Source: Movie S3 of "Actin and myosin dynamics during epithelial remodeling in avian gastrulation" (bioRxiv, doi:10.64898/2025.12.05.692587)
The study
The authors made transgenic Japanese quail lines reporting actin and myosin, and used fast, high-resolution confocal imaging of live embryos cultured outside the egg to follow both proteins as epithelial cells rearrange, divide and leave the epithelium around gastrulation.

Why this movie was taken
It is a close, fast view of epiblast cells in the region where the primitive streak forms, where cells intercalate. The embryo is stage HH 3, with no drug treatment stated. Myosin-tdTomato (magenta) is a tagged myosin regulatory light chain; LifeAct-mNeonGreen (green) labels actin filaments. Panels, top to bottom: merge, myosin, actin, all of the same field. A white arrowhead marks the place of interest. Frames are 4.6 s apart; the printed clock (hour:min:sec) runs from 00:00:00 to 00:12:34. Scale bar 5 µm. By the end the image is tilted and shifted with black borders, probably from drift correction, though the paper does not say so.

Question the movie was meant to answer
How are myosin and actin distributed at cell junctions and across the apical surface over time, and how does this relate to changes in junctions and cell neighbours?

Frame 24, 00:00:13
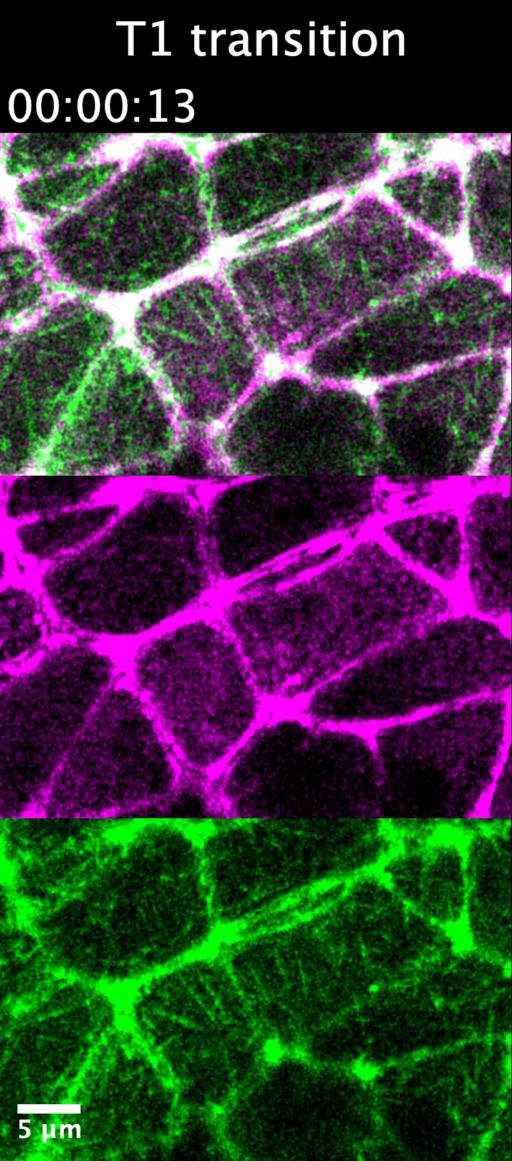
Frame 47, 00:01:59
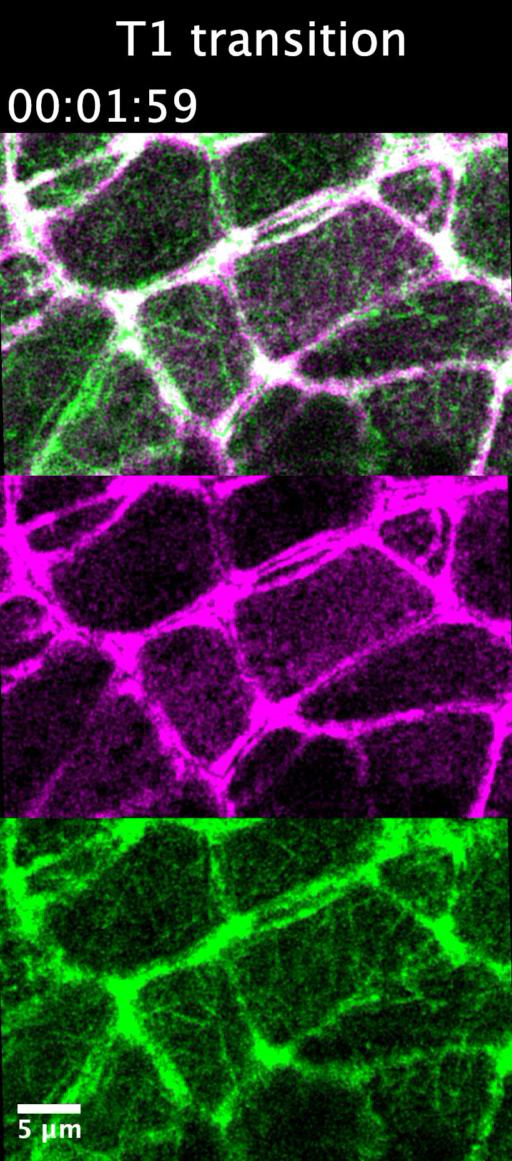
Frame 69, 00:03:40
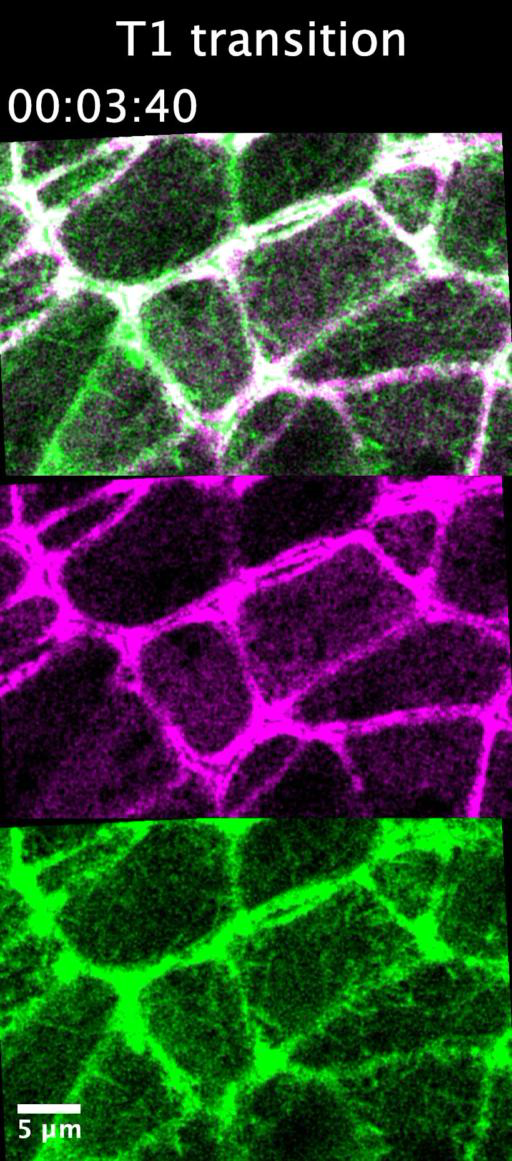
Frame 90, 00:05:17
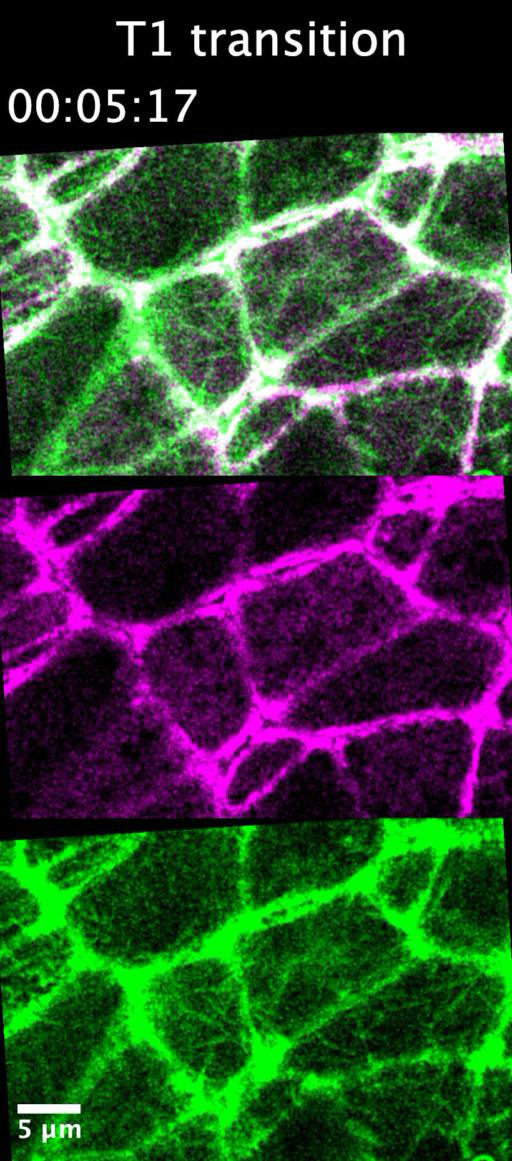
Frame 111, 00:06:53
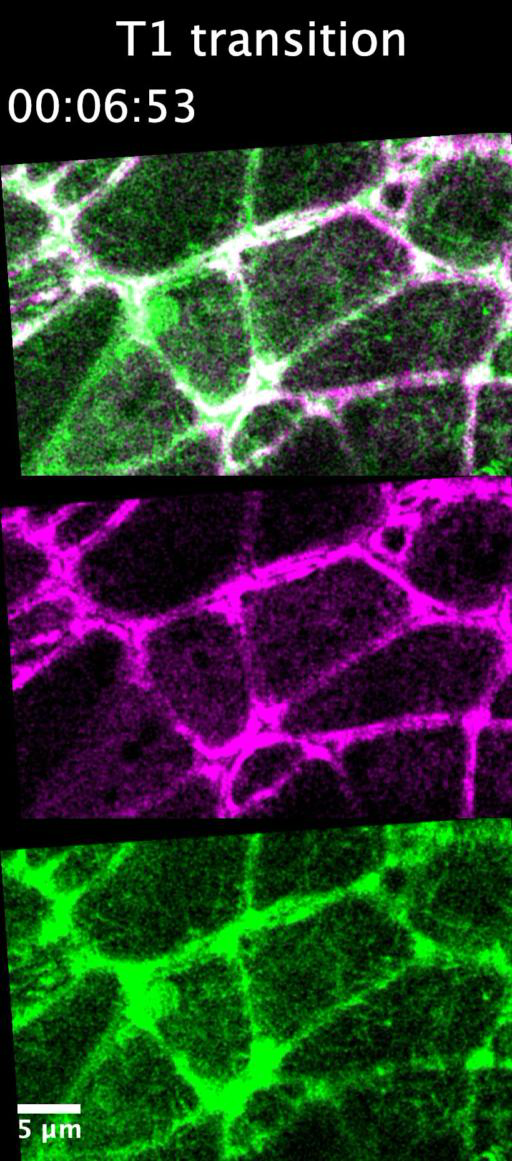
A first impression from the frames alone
The split cable encloses a gap poor in both proteins that later closes, so it may be a hidden slit-like apex and not only two separated belts. Early on, two strands carrying both actin and myosin flank a narrow gap several micrometres long that is dark in both channels. The gap thins and is no longer evident by about frames 142-153, leaving a thick bar. Paired belts seen elsewhere at 00:11:20 instead flank an actin-rich core, as expected if filaments are dense at a shared junction. The missing core here fits a very narrow cell apex closing sideways, or an opening between the two membranes. The notes assumed one belt per adjoining cell. Real belt peeling, with the junction itself below the plane, remains possible.

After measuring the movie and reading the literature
Slit in thick cable resembles a closing cell
In one thick contractile cable of an early quail embryo, a thin slit that is dark beside its bright edges but still contains actin closes within about nine minutes, probably because it is the shrinking outer face of a third cell, although no membrane label was there to prove it.

What cannot be settled comes first: no membrane label or z-stack exists for this embryo, and a substitute test of whether gap fluctuations follow the marked cell failed its own positive control. Everything below concerns one slit in one cable.

The gap is real, but its anatomy was misread. Straightened profiles show three myosin strands. The upper two, about 0.6 um apart with actin between them, look like the paired belts of two apposed cells. The reported gap lies below them, 1.5-1.6 um across at first. It is a lens with pointed tips, and it shrinks both ways: from 10.3 to 4.0 um in length and 1.5 to 0.9 um in spacing by frame 90, leaving a bar by about frame 142.

The gap is not poor in actin. It is darker than the strands, yet exceeds the marked cell's apical actin in 28 of 28 frames; its myosin equals that cell's. This disfavours an empty opening. The contrast with actin-filled belt pairs is weaker than it looks: clear in hand-placed profiles, overlapping in an automatic scan (0.65-0.83 for the slit, 0.08-1.23 for other gaps).

The ingression movies give comparable slits in 2 of 4 movies opened, one each. In S4, paired myosin belts with membrane between them bound both sides of a narrow ingressing apex, without a midline membrane peak, though a small extra membrane peak lies just inside one side. In S6, a closing ingressing cell has two peaks on one side and one on the other in 2 of 3 frames, as here; its gap actin is only slightly raised in 2 of 3 frames. The estimated closing rate, about 2.4 um2/min from a check lengths and spacings, lies within the paper's ingression range.

I favour a third cell's narrow, constricting apex at about 65%. Against it, the third strand never splits into the two belts expected, and equal myosin on both sides of it would suit a belt peeled off within the marked cell (about 22%). A bleb or detached membrane remains possible (about 10%). That a third cell exists, owns the ring and ingresses is inferred; cause is untested.

The paper already describes ingressing cells forming an inner belt, becoming oblong and closing, with gaps and thickening in neighbours. None of Figures 1-5 or the two supplementary figures viewed shows this slit, and the legend does not mention it. What remains new is one unannotated instance of a known process within a movie labelled T1 transition. The value is a modest caution that a thickening cable may contain more than one junction.

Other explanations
(1) A second belt peeled off within the marked cell, S1/S2 being the junction (about 22%). For: single S3, equal myosin on both sides of S3. Against: actin differs across S3 in 28 of 28 frames; filaments seem to end at S3 (by eye only); both tips closed; similar slits in ingression movies.
(2) Membrane gap or bleb from cortex-membrane detachment, which the paper describes around constricting cells (about 10%). Against an empty opening: gap actin above apical level. A bleb or out-of-plane LifeAct haze is not excluded.
(3) Just two apposed belts of one junction (about 2%). Against: the likely pair is S1/S2; but the actin-core argument overlaps other gaps in a check.
(4) Focus, registration or compression artefact (about 1%). Against: the slit is in both channels across sampled frames 22 to about 100.

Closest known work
Nearest: the source preprint (opened). Same reporters, stage and closing process; differs in that this slit, in a movie labelled T1 transition, is not pointed out.
PMC10171865 (opened by passages): mouse streak cells ingress by asynchronous apical junction shrinkage; reports no significant pattern of elongation during constriction. Differs in species, ZO-1 label and 5-min interval.
PMC8887740 (opened by passages): STED of fly germ band and a model of separate apposed cortices; supports paired belts, no slit apex seen in the passages.
PMC4029171 (search opening only): single-cell ingression in chick.
Left as new: only this one unannotated instance inside a cable.

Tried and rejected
Fluctuation correlation across S3: failed positive control, no inference. Automatic gap scan: slit's actin ratio overlaps other gaps, so the ratio is not diagnostic. Richardson-Lucy sharpening and S3 width: did not resolve two belts in S3; an extra actin line near the left tip is by eye only. Myosin level as cell tag: equal to the marked cell, does not separate the readings. Fits from frame 58 on unreliable (gap level reached 0). Detected gap length after frame 110 may be seams. First script failed on an import.

